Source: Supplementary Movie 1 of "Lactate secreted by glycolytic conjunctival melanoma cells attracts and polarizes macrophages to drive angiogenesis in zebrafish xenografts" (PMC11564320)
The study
The authors graft human conjunctival melanoma cells into living, anaesthetised zebrafish larvae to study how tumour cells, macrophages and blood vessels interact, and whether tumour metabolism plays a part.

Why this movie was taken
It illustrates the basic xenograft assay. CRMM2 cells (a conjunctival melanoma line from a local recurrence; mCardinal, shown yellow) were injected into the perivitelline space of a larva at 2 days post fertilization. The host is Tg(kdrl:EGFP; mpeg1:GAL4-VP16; UAS-E1b:NfsB-mCherry): endothelial cells of the vessels are cyan and macrophages magenta. The assay examines the sub-intestinal vein plexus (SIV); it is not labelled in the frames. No drug treatment is mentioned for this movie. Single panel, Leica SP8 confocal, 20X objective. The text describes time-lapses from 2 to 24 h post injection at 15 min intervals, and the legend says 24 h; this file has only 14 frames, so the time between its frames is uncertain. No clock or scale bar is visible in the first and last frames.

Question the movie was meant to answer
How, if at all, do the vessels, the macrophages and the grafted cells change in position, shape or number over the recording?

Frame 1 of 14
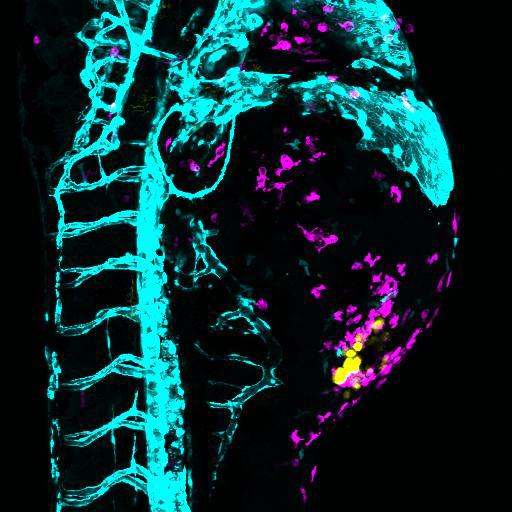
A zebrafish embryo carries a small human melanoma graft in the perivitelline space, the narrow gap between yolk and overlying skin. The kdrl reporter outlines the host endothelium: the axial artery and vein, the intersegmental vessels, and the broad common cardinal vein over the anterior yolk. At this age the SIV normally grows ventrally from the cardinal vein over the yolk, with BMP and VEGF signals promoting its sprouting. A graft supplying extra VEGF could redirect it, and macrophages could help by secreting factors or guiding tip cells, or instead clear the foreign cells.

The SIV is still immature, an open arcade with fine branches and a short pointed spur at its ventral edge, separated from the graft by an avascular gap. Thin sprouts from some intersegmental vessels show that ordinary trunk angiogenesis is also under way, so growth alone will not prove a tumour effect.

The mCardinal-labelled CRMM2 cells form a compact cluster of rounded cells without obvious invasive protrusions. Macrophages crowd around them and line the nearby ventral yolk margin, while others, some branched, are scattered over the yolk. This suggests early recruitment, probably by injection damage as well as tumour cues, but one frame cannot show their arrival.

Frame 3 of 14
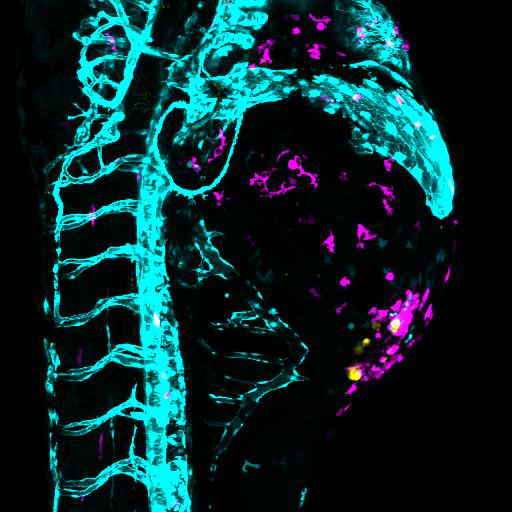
The host is probably clearing part of the graft while its vessels keep growing. The chain of CRMM2 cells breaks up, first spreading apart and then shrinking to one bright rounded cell at the posterior end, a few dimmer ones, and one inside the macrophage mass. Engulfment of dying or damaged human cells would explain this, but the overlap with macrophages could be one cell lying above another, and some cells may have moved out of the imaged depth.

Macrophages leave the posterior yolk margin and pack into a dense mass on the anterior and ventral sides of the graft, so they are still being held there. Those over the yolk change position and extend branches, as patrolling cells do.

The SIV arcade advances ventrally over the yolk by nearly half the distance between two intersegmental vessels, its cross-branches lengthening and its spur moving with it. The trunk slides a little toward the head but not ventrally, so this advance is real growth or migration. It narrows the gap to the graft, but normal SIV growth takes the same direction, and no macrophages line this front.

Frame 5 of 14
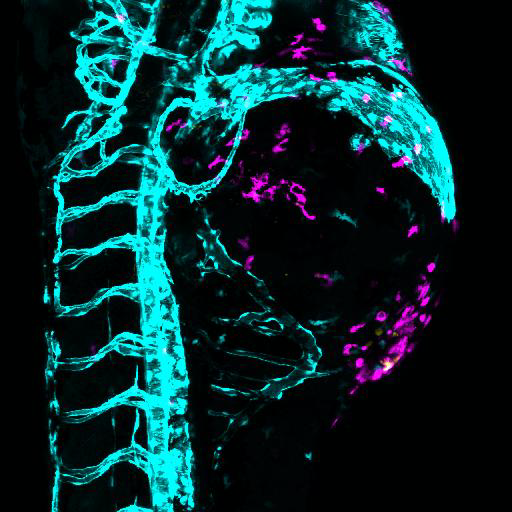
The SIV now sends a tip toward the graft while the macrophages apparently keep clearing it. The ventral spur lengthens into a long, thin process, probably a tip-cell extension, that nearly spans the gap to the macrophage cluster. The arcade behind it advances more slowly, and one of its cross-branches now encloses a small loop. Midway through the interval an elongated macrophage lay right at the spur's tip, so the front is no longer free of macrophages. It may have guided the tip cell or just been passing, and normal SIV spurs also grow ventrally, so a tumour-derived signal is not proven.

The bright CRMM2 cells break into smaller, dimmer spots, leaving one clear signal that overlaps a macrophage at the ventral margin. Macrophages loosen from a dense mass into separate cells spread around the graft site, some of them ring-shaped as if holding a large vacuole. That strengthens the case for engulfment, though the mCardinal inside them could still be overlap in depth.

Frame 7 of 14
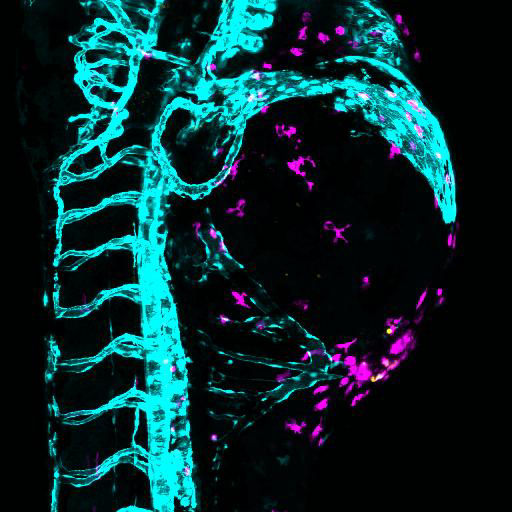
Macrophages and the SIV front now meet, and the macrophages cover most of the remaining distance. They first spread from the graft onto the tip of the arcade, then surround it, with others lying beside the leading vessels and posterior to the graft. The spur itself gains little length; instead the arcade apex moves up behind it. That fits the normal SIV, which moves ventrally as a collective sheet behind leading buds, mostly paired cells rather than a single tip cell with stalk cells behind (PMC4689221). Both leading limbs keep paired endothelial walls around a dim centre, a hollow profile they already had before the macrophages arrived, so an open vessel rather than a solid cord is advancing. The macrophages could be steering or bracing the bud, but they reached it after the spur had already extended, so they are unlikely to have started it.

CRMM2 signal persists as a short chain within the macrophage mass and one bright, rounded spot at its anterior edge, so clearance is incomplete and the graft shows no clear growth. Over the yolk, macrophages separate and extend branches, consistent with continued patrolling.

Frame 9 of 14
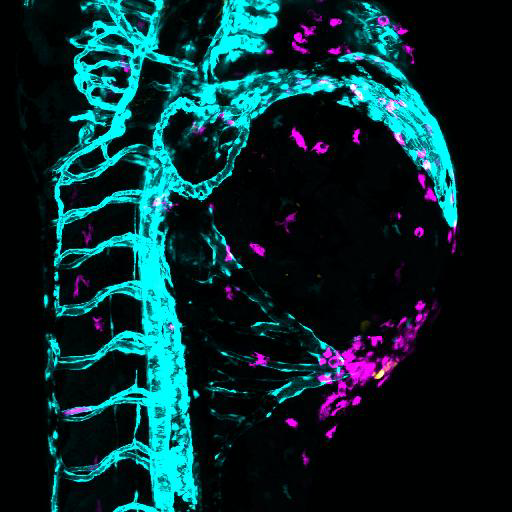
Macrophages now close over the junction between the SIV and the graft, while the spur keeps extending beneath them. They repack into a dense mass that extends along the anterior ventral yolk margin, and several rounded, ring-shaped cells sit directly on the arcade apex. The endothelial signal still shows the spur as a thin taper running from the posterior limb under the macrophages; its tip gains about a quarter of an intersegmental spacing by midway and then holds, still short of the main CRMM2 spot. Macrophage contact therefore does not collapse it, although nothing here shows that the contact drives it. The posterior limb stays broad and hollow, but the links from it to the trunk-side branches and to the posterior end of the arcade become faint or broken, which may be early remodelling or vessels leaving the imaged depth.

The CRMM2 graft no longer shrinks clearly. Its total signal is close to that at the start of the interval, and the chain gathers into one main spot in the macrophage mass. The bright anterior spot shows midway and not at the end, which alone cannot distinguish clearance from a cell hidden or out of depth. A dim, rounded signal remains nearby.

Over the yolk, macrophages become fewer, and several are compact or ring-shaped.

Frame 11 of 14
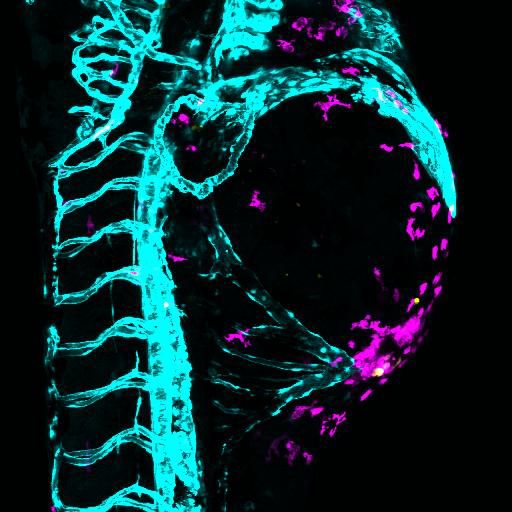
The SIV apex now reaches the edge of the macrophage mass around the graft. As the ring-shaped macrophages clear from the apex, the two leading limbs are seen meeting in a blunt point, further ventral than before by about a fifth of an intersegmental spacing. The spur barely moves, so the apex catches it up and only a short stub still projects into the macrophages. In normal larvae the leading buds are likewise taken back into the SIV as ventral migration ends (PMC4689221), so this need not be a failed attempt to enter the graft. The middle stretch of the anterior limb now shows paired walls with a dim centre, as both limbs did nearer the apex earlier, probably because more of this vessel is open or in view.

The macrophages shift anteriorly, with a looser string along the yolk margin toward the cardinal vein and others posterior to the graft. Few remain over the central yolk. One branched cell moves among the SIV cross-branches and ends beside the dorsal end of the most anterior one.

The main CRMM2 signal persists, so the graft is holding rather than being cleared quickly. A small, round mCardinal spot shows again midway just anterior to where the earlier one was lost, so it is probably the same object. It then moves along the margin among macrophages, either as a fragment carried by one or as a displaced tumour cell.

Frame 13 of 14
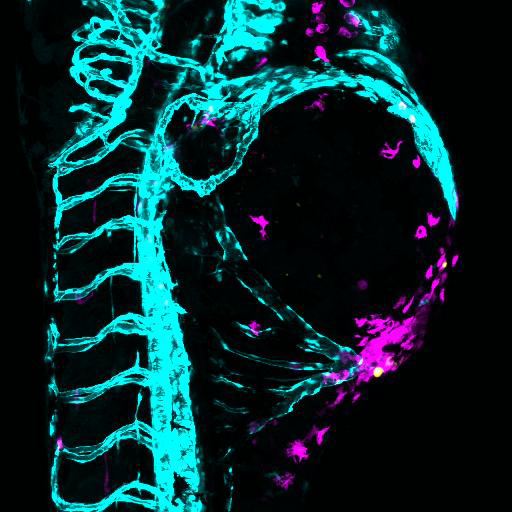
The SIV is maturing as it meets the graft rather than sending out a new sprout. The shared apex moves ventrally at about its recent pace, and the last stub of the spur is absorbed into a blunt end. Both leading limbs keep paired endothelial walls around a dim centre along much of their length, so they remain open-looking vessels. One fine cross-branch loses its visible link to the anterior limb and remains as a short isolated segment. This suggests pruning: in normal SIV remodelling most loops are removed by regression of a cross-branch (PMC4401649). A branched macrophage lay beside the branch's dorsal end before the link was lost, moved off midway, and a macrophage lies on the remnant afterwards. Macrophage contact thus comes both before and after the loss, but not at the end that detaches, and no role is shown.

Macrophages again spread from the graft onto the apex. One briefly stretches long branches between the mass and the anterior limb, while others settle along the posterior limb, so contact with the vessels is dynamic but repeatedly renewed.

The main CRMM2 signal stays rounded at the edge of the macrophage mass, with no growth or invasive protrusions. The small mCardinal spot keeps moving anteriorly in step with margin macrophages, which favours carried cell material, though a displaced tumour cell remains possible.

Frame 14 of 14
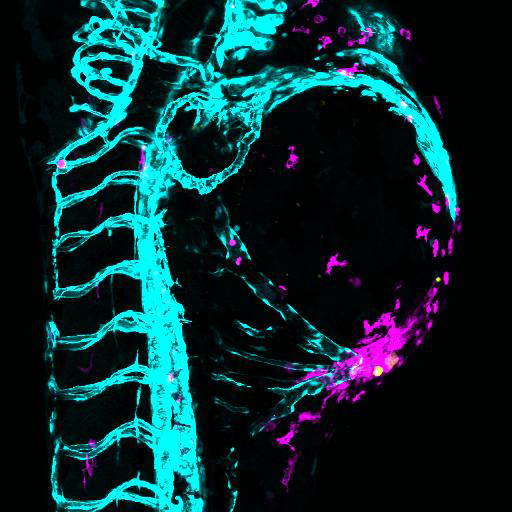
Macrophages close over the SIV apex again while the vessels hold their ground. Their mass becomes more continuous, spreading from the graft across the meeting point of the two limbs and in among the nearby branches, with elongated cells trailing along the posterior side. The apex does not advance measurably and both limbs keep their paired walls, so the plexus ends the movie in contact with the macrophage mass, without a visible sprout into the tumour. The isolated branch segment persists after its macrophage leaves, so there is no sign that this macrophage was removing it.

The main CRMM2 signal is unchanged, and a dimmer rounded one beside it becomes clearer within the macrophages, perhaps engulfed material or a cell shifting in depth rather than division. The small mCardinal spot reverses toward the graft and lies beside a macrophage, so the earlier steady anterior transport did not last and carriage is less certain.

Overall, the graft lost most of its signal early and then held at a small remnant, while macrophages gathered around it and on the vessel apex. In other zebrafish xenografts macrophages sit at vessel tips and are needed for VEGFA-driven graft vascularisation (PMC6307908), but without an uninjected control, tumour- or macrophage-driven SIV growth remains unproven here.

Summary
The larva brings two processes together at the graft: macrophages gather around human cells, some probably damaged, while the SIV grows ventrally over the yolk. In frame 1, CRMM2 cells form a compact cluster already surrounded by macrophages, and a gap separates it from the immature SIV. By frame 5 more than nine-tenths of the mCardinal signal is gone, probably because macrophages engulf dying cells, although fading or loss from the imaged depth could contribute. After that the small remnant holds roughly steady. The SIV meanwhile advances with a thin, pointed spur leading toward the graft.

Macrophages reach the SIV front by frames 6–7 and cover its apex in frame 9, while the spur keeps extending beneath them to frames 8–9. The apex then catches up with it, and by frames 12–13 the spur is absorbed into a blunt point at the macrophage mass. Normal SIV leading buds are likewise reabsorbed as migration ends (PMC4689221). Both limbs look hollow throughout, and some cross-branches lose their links. The frame interval is uncertain, so these stages cannot be given in hours.

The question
All three populations change, so the movie answers the descriptive question clearly but the causal one only partly. The SIV apex moves ventrally by about one and a half intersegmental spacings, almost stopping between frames 13 and 14, and the arcade narrows from a rounded front to a point at the graft site (frames 1, 5, 11 and 14). The trunk does not move ventrally, though it slides headward by up to about two-thirds of a spacing, so the bending of the SIV along the body axis is partly body movement. Macrophages loosen, regroup and repeatedly cover the vessel apex (frames 5, 9 and 14). Their area over the yolk falls by about two-thirds while that around the graft roughly doubles from frame 5 to 14; the total ends near its starting value, so redistribution is better supported than a rise in number. The CRMM2 cluster dwindles to a few rounded signals by frame 5, with no visible growth or invasion later. Without an uninjected or sham-injected larva, the movie cannot show that tumour or macrophages direct the SIV, and it does not test metabolism.

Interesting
1. The SIV keeps converging on the macrophage-rich site after most CRMM2 signal has gone (frames 5–13). Macrophages or injury might sustain the cue, the few remaining cells might suffice, or normal growth may simply end there. The convergence is clear; its cause is uncertain. In other zebrafish xenografts, ablating macrophages reduced vascularisation only when the graft supplied enough VEGFA (PMC6307908). Compare sham, dead-cell and live-cell grafts, with and without metronidazole ablation of the NfsB-expressing macrophages.

2. Some SIV connections seem to be lost as the limbs mature: links behind the posterior limb fade by frames 7–9, and an anterior cross-branch is isolated in frames 12–13 and stays so in frame 14. Normal SIV remodelling removes most loops this way (PMC4401649), so flow may be favouring the main limbs. Confidence is moderate, since dim vessels may leave the imaged depth. Image blood flow and endothelial nuclei together.

3. Vessels far from the graft also remodel: the loop that probably belongs to the pectoral fin thickens, while the common cardinal vein narrows to roughly half its area in view (frames 1, 9 and 14). These changes are clear and probably developmental, so they could serve as internal staging references. Measure them against SIV length in injected and uninjected siblings.

